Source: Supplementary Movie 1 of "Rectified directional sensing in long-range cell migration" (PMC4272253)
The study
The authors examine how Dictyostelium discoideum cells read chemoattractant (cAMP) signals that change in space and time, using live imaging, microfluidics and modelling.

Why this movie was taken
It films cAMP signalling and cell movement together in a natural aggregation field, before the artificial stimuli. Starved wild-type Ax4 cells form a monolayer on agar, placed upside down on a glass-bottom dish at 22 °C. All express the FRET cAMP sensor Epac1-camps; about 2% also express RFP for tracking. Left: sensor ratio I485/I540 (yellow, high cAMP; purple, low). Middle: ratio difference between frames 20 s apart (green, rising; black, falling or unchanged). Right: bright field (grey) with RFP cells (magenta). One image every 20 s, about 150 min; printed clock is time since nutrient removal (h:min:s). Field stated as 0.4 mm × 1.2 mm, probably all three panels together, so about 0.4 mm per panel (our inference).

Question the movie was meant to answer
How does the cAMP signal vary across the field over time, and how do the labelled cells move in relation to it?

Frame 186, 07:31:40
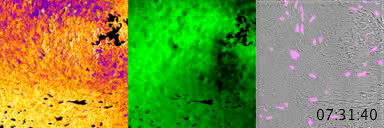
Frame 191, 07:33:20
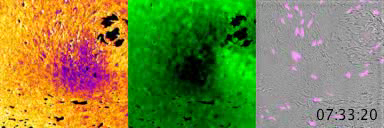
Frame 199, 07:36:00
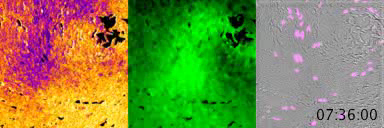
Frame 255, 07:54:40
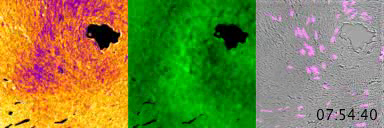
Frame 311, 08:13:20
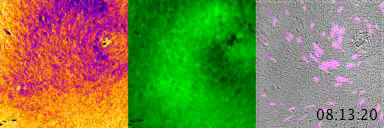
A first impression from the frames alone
The spiral turns too fast to be one ordinary arm circling the hole. Seen: the hole is roughly 90-100 µm wide at 07:42-07:54 while rises recur every 3.5-4 min. It is still about 55 by 90 µm near 08:03, when the interval is about 3 min. One arm hugging that rim would travel about 280 µm per turn, i.e. 70-90 µm/min. Fronts measured in the notes move at about 50-60 µm/min before (07:22-07:36) and 45-50 µm/min later (08:50). The mismatch does not depend on the assumed scale, because rim length and front speed share the same pixels. The period also shortened while the hole grew, the opposite of a simple pinned wave. Inference: two arms may share the hole, the front may run faster along the rim, or the true pivot may lie beside the hole or beyond the right field edge. The notes assumed one arm and did not test this.

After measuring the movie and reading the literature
Two spiral arms, not one, circle the hole
In one film of aggregating slime-mould cells, two cAMP wave arms circled the same bare hole for about half an hour: all 8 fronts followed round came back as the second-next pulse, so a lap took 6-8 minutes although pulses passed every 3-4 minutes.

A starved Dictyostelium sheet relays cAMP as a rotating wave. Here a bare hole opens near the pivot, and the first reader noticed that pulses arrive too often for one arm circling the rim at ordinary speed. This is one field in one movie, its right side is cropped, and neither the cause of the change nor its repeatability can be tested.

The mismatch is real. With a rim of about 280-300 µm and pulses every 3.6 min, a single arm would need about 80 µm/min. Fronts near the rim move at about 50 µm/min, slower than the 64-69 µm/min farther out.

Two arms share the hole. Following each rising front right round it, 8 of 8 fronts starting at frames 184-261 came back as the second-next pulse, after 24 falling to 17 frames. With shifted loop centres the count stayed at two in 261 of 271 tracks, the rest being lost; the noisier ratio panel gave 213 of 273, with 4 contrary. Phase winding is two turns, and opposite sides rise together. The same methods return one for the early spiral and zero away from the hole, and one in 171 of 177 tracks after frame 350.

The arm number near the hole reads one, two, one, two, one; the second two-armed stretch is noisier. The second core first appears in frame 176 near the right edge, with no opposite partner in view. Arrival of a same-handed neighbour is the likeliest origin, but the gaps were opening there and the field ends, so this is inference from one event. As the hole shrinks one core is displaced toward the top edge and the pulse interval lengthens. Gaining an arm probably helped pulses quicken while the rim grew, yet it is not the whole cause: the period fell gradually, laps themselves sped up, and a later one-armed wave without a hole also beats every 3.65 min.

The source paper uses this field only for cell movement; in the text, Fig. 1 and Supplementary Fig. 2 I found nothing on arms or the hole. The nearest paper, PMC10027319, pins spirals to agarose blocks and describes multi-armed waves after the cell ring closes; PMC6478855 shows two-armed spirals in a mutant. What remains new is a two-armed wave on an open natural hole in wild-type cells before closure. A wider field, and arm counts around the agarose blocks, would test it.

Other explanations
ONE ARM WITH A FAST RIM SPEED: about 2%. Needs about 80 µm/min; rim speed is 50-51 and lower than farther out; 0 of 8 fronts returned as the next pulse.
PIVOT BESIDE THE HOLE OR OFF-FIELD: about 1% for 204-282. Off-hole loops sum to zero; shifting the loop centre leaves the count at two. It is partly true at about 285-302, when one core sits toward the top edge, about (94,7) to (115,2).
ARTEFACT of mask, filter or difference panel: about 1%. Both panels agree, though the ratio panel is noisier (56 of 273 fronts lost), and the same code returns one in controls. No duplicated frames.
TWO NEIGHBOURING ONE-ARMED SPIRALS INSTEAD OF A BOUND DOUBLET: while the hole is open these are not distinguishable outside it. After closure two cores are resolved about 15-30 px apart.
ARM CREATED AT THE GAPS INSTEAD OF ARRIVING: about 30%; not excludable.

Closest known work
PMC10027319 (eLife 2023; opened), nearest. Same: cAMP spirals pinned to agarose blocks (radius 25-150 µm) with shortening period, attributed to tip speed and excitability; single- to multi-armed transition in aggregates with pulse period kept (one arm 3.4 min; three arms lap 10.1, pulse 3.3 min). Differs: they state single-armed spirals destabilise only once the ring of cells fully contracts, through disordered patches; their block-pinned spirals are followed by one tip. Left as new: two arms on a natural open hole before closure, arm count 1-2-1-2-1.
PMC6478855 (opened): one, two and 4-5 arms in the same aggregate of a tgrB1-/tgrC1- mutant by FRET. Differs: mutant, no hole described in the passages read.
PMC6345914 (opened by keyword): spiral and rotational waves, no arm count in passages read.
PMC4938087 (opened by keyword): spiral cores and a phase singularity, no multi-armed spiral found.
PMC13710842 (opened by keyword): multi-armed bands of chemotaxis-deficient cells; different mechanism.
PMC3732196 (not opened; abstract): multi-armed spirals in a neuron model.
Siegert & Weijer 1995 (multi-armed mound waves): only as cited in PMC10027319, not read.

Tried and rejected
A 6-18 frame band-pass gave false extra charges at frames 1-60, where the period is about 21 frames; those charges are not used. An off-centre loop on the early spiral gave 0.91. Fast rim travel and a pivot outside the hole were tested and rejected. That the period simply halves on gaining an arm was rejected. Singularities during 284-296 are noisy, so the displaced core's exact path is not claimed. The first run of the front-following test returned no output and was rerun. Fronts starting at 160-172 gave mixed counts and are not evidence for either state.

